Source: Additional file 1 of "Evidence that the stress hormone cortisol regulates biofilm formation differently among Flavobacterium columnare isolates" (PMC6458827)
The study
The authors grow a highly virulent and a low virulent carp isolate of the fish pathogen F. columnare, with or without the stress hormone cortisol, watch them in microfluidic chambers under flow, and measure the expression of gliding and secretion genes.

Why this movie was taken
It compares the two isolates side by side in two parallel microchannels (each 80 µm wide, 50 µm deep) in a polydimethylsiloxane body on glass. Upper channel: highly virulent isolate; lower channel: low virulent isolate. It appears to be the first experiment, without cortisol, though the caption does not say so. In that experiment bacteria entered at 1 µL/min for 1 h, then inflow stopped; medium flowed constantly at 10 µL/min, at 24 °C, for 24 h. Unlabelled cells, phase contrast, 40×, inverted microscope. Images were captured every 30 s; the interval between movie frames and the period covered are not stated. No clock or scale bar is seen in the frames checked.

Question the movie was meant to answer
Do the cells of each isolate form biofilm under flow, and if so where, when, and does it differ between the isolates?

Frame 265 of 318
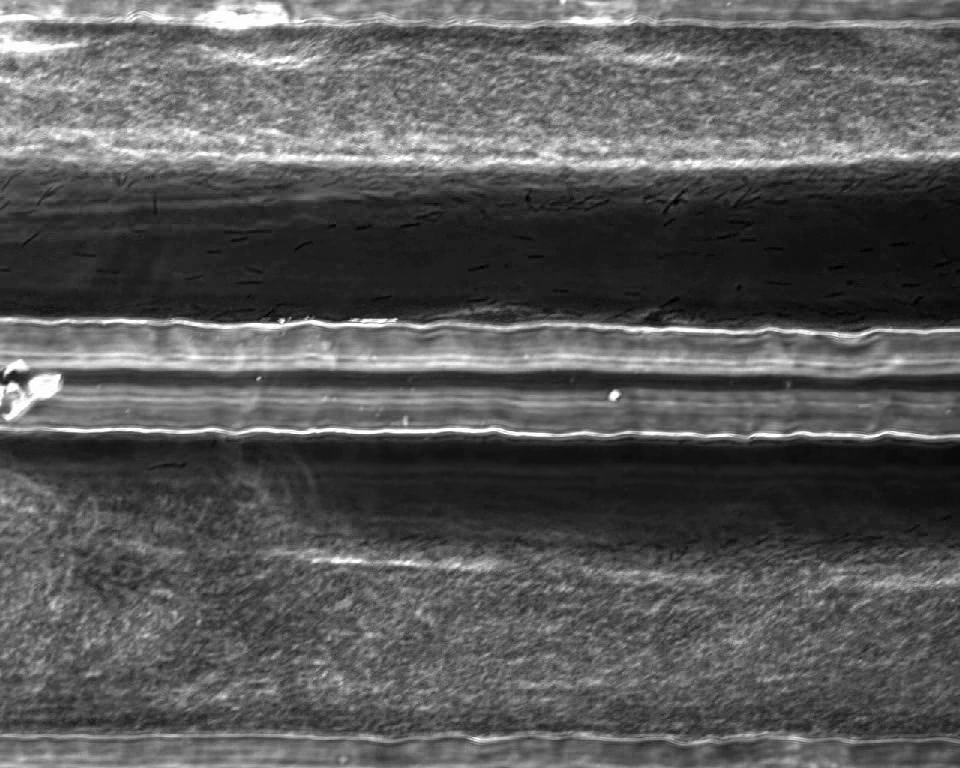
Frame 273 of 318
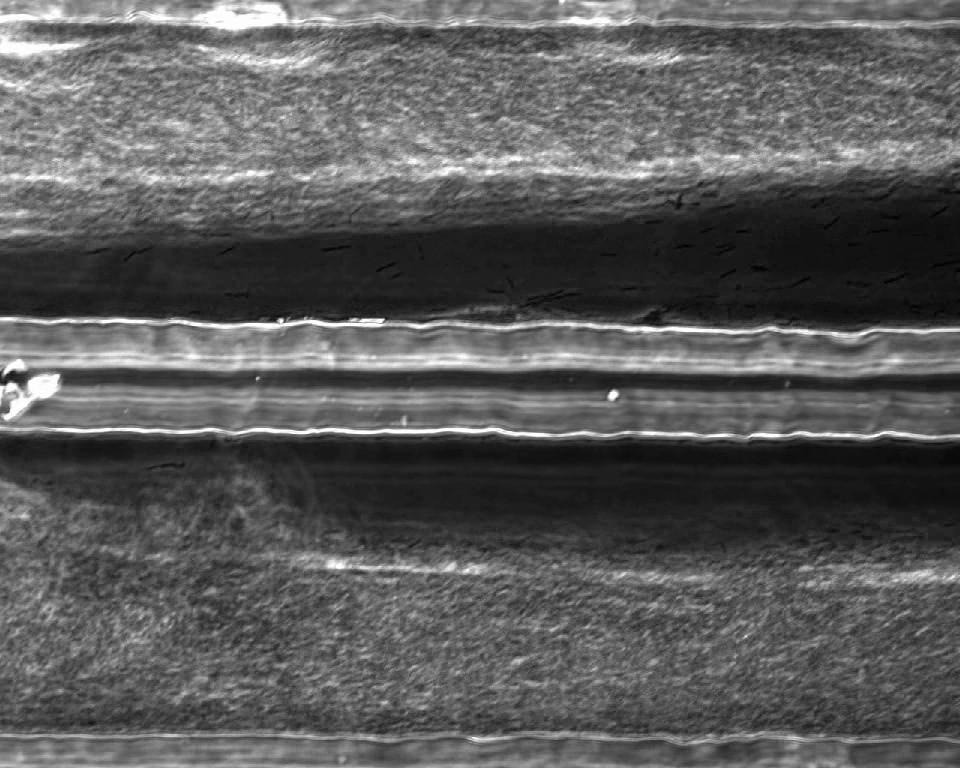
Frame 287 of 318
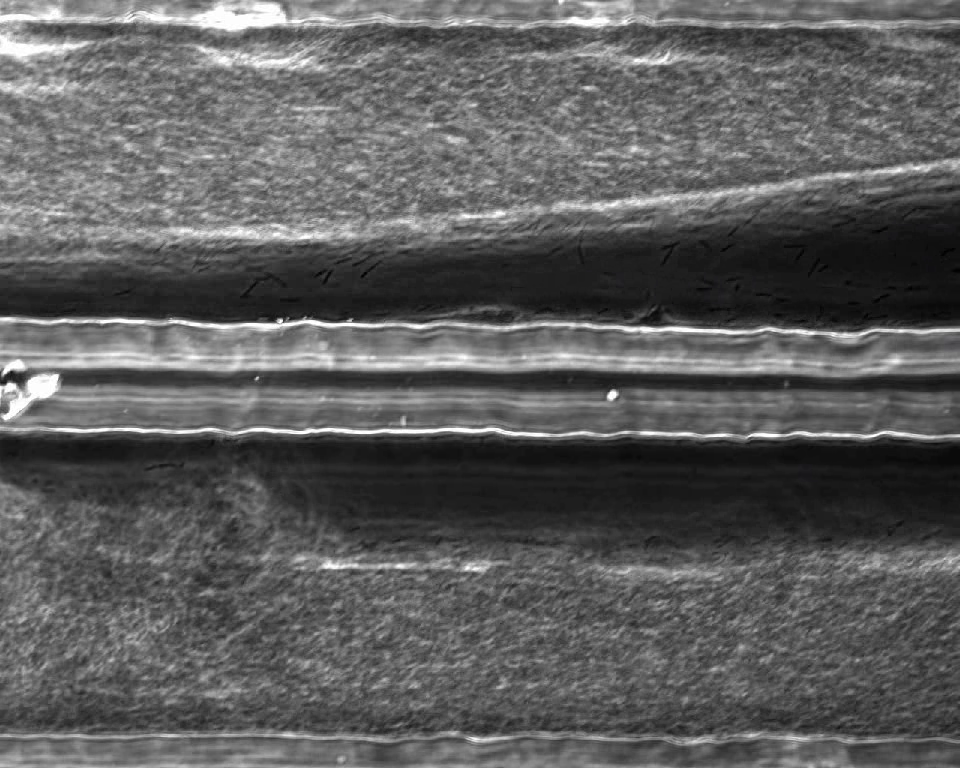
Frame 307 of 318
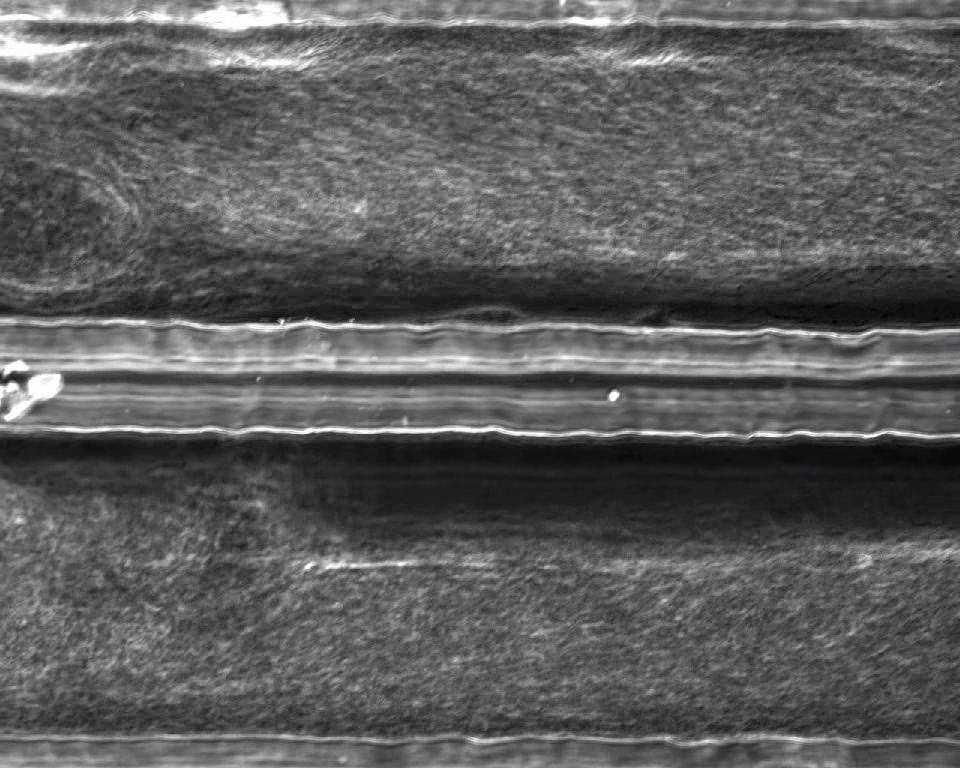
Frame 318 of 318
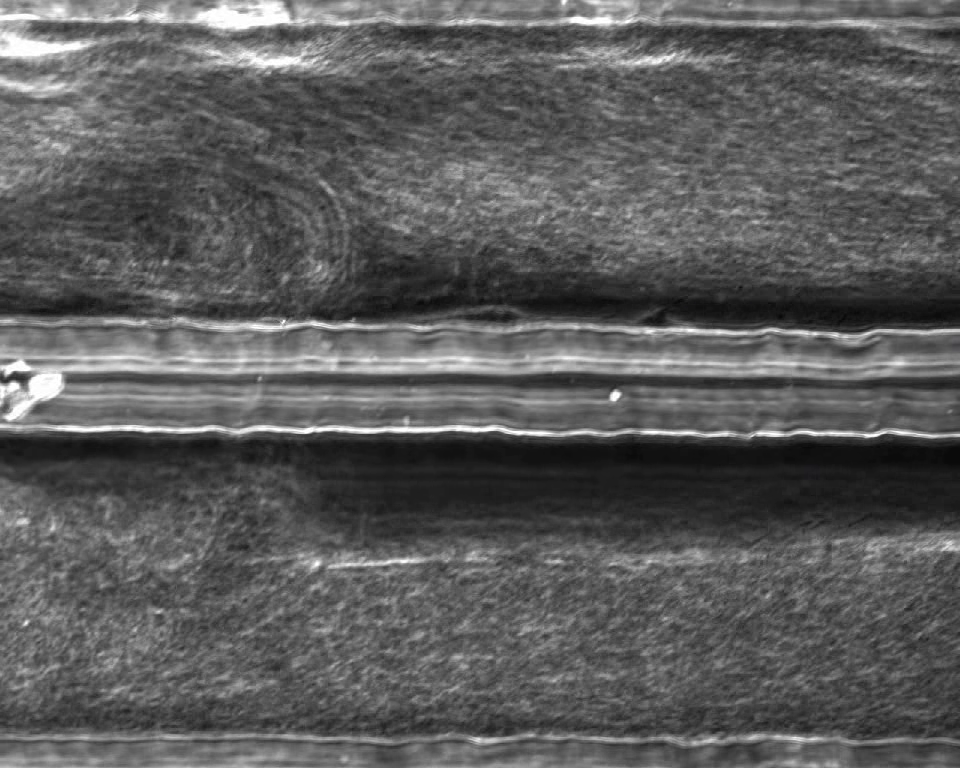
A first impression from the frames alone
A coherent whorl rolls through the mature biofilm. Frames: a rounded, darker lobe enters by frame 307 and by frame 318 carries several nested curved streaks around its front. It pushes brighter biofilm ahead of it, while bright patches at the outer wall stay in place. Inference: packed rods and matrix are bending and rolling as one soft solid or very viscous fluid. Possible causes are flow-driven folding, buckling under growth outside the view, or an orientational defect (comet- or vortex-like) in a dense layer of gliding rods. Division alone would hardly give a coherent curved front. The background mentions neither folding nor whorls.

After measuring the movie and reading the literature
A soft biofilm lobe slides and bends forward
In one event in one channel, a rounded lobe of packed fish-pathogen bacteria slid slowly downstream, with rows of cells bent into nested arcs at its nose and only a little turning; what drove it was not tested.

The first reader saw a whorl entering the mature biofilm of the highly virulent isolate and proposed that it rolls. The structure is real, in one event in one channel. Rolling is at most slight, and the cause could not be tested, because there is no pressure record, flow pause, depth or upstream view.

From about frame 301 a rounded lobe enters at the left, between film on the outer wall and the narrowing gap by the inner wall; by frame 318 nested arcs surround its nose. Duplicate frames, saturation and drift do not explain it. Its front moves about 18 px (5 µm) per frame, while attached film moves 0-2.3 px. The frame interval is unstated; at the 30 s capture interval this is about 10 µm/min, roughly a million times slower than free medium, so it is not a drifting clump.

Rows of cells that lay along the channel are bent around the nose, giving a comet-type (+1/2) alignment defect with a -1/2 partner. Such defects occur in 14 of 16 lobe-zone frames and 0 of 47 comparison frames, all from a single event.

Turning has the same sense in 12 of 12 frame pairs but adds up to only about 18 degrees, with comparable shear until frame 314 and almost none at 317, when the arcs are clear. The lobe shortens lengthwise in 8 of 12 pairs, then expands in the last three. I infer rows bent and stacked at the nose of a sliding lobe, with the caveat that fits at 309-315 are poor.

The likely driver is the flow. The clear gap at the left edge falls from 123 px (frame 263) to 5 px (293) before the lobe appears. Against this, the gap closes unevenly, a dark strip persists downstream, and attached film sped up at 290-295 but had slowed by 300. Push from growth upstream is a fair rival. Gliding-powered motion is less likely but lacks a non-motile control, and two measures of front speed disagree at the end. The low virulent channel has fainter arcs around frames 228-236 and a film that creeps forward and back, so nothing here marks virulence.

The paper reports filling, sloughing and rebuilding; Fig. 1 shows curved bands in both isolates, but the text read does not describe or measure the lobe. Folding of confined biofilm under flow and folding that makes +1/2 defects are each published. What is left is one new case of a known kind.

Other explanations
1. Growth-driven push or buckling from upstream, about 20%. For: known in confined biofilm under flow (PMC9208754); in-plane expansion at 315-317 (dudx + dvdy 0.02-0.13 per frame). Against: lobe speed falls from 24.5 (pair 313) to 11.6 px/frame (pair 315), abrupt for growth. Not separable here.
2. Active, gliding-driven +1/2 defect, about 10%. For: a +1/2 comet advances head-first. Against: material moves at least as fast as the mapped defect over 308-312 (17-20 against about 13 px/frame) and 316-318 (about 10 against 7.5). But the texture front moves faster than the interior at 315-317 (17.5 against about 10), so the measures conflict. No non-motile control.
3. Rolling, about 5%. For: the turning has one sense in 12 of 12 pairs. Against: only 18 degrees in total, comparable shear through 314, and 0.0003 rad at 317 when arcs are clear. Partial rolling is not excluded, since the fits at 309-315 are poor.
4. Drift, focus or splice artefact, about 3%. Against: septum static between frames, drift at most 3 px. Material rising through the focal plane cannot be excluded.
5. Clump carried by free medium, about 2%. Against: roughly a million times too slow if the interval is 30 s.

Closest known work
Nearest: PMC9208754 (passages opened): P. aeruginosa biofilm under constant flow in PDMS microchannels; wrinkles and folds by growth-driven buckling-delamination. Same: folding of a laterally confined film under flow. Differs: growth is the shown driver; no sliding lobe or alignment defect in the passages read.
PMC6533293 (passages opened): chaining B. subtilis; biofilm folding makes +1/2 defects that move outward and split, leaving a -1/2. Same: folding origin and defect types. Differs: unconfined and growth-driven, no channel flow in the passages read.
PMC8352988 (passages opened): simulated viscoelastic biofilm migrating downstream in shear. Same: slow downstream creep. Differs: simulation, no whorl in the passages read.
PMC8481357 (passages opened): F. johnsoniae microcolonies moved by gliding base cells. Differs: spherical microcolonies, no whorl.
PMC7918930 (passages opened): F. johnsoniae spreading biofilm; a search for vortex and whirl terms found nothing relevant.
PMC6180060 (abstract only): growing E. coli colony with +/-1/2 defect pairs.
Left as new: one example of such nose arcs and defects on a sliding lobe of F. columnare film in a nearly closed flow channel. Ten searches of open papers only.

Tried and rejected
Rolling as the main motion: tested with a synthetic-rotation control and not supported, though slight clockwise turning appears in 12 of 12 pairs. The control had no strong deformation, so it does not validate the poor fits at 309-315. First flow maps were capped at 24 px and saturated at 312-314; repeated with a wider range. The 3-pair curl fits are superseded by single pairs. A phase-correlation drift hint was bounded by landmarks at 3 px. A full (+1) vortex was not found at the 20 px test radius; larger radii were not mapped. LV repeat is weak: film moves forward up to 6 px/frame by 232, then back by 1-3, and which 7 of 15 frames hold defects was not matched to the visible arcs. Film speed against gap closure did not give a clean relation.

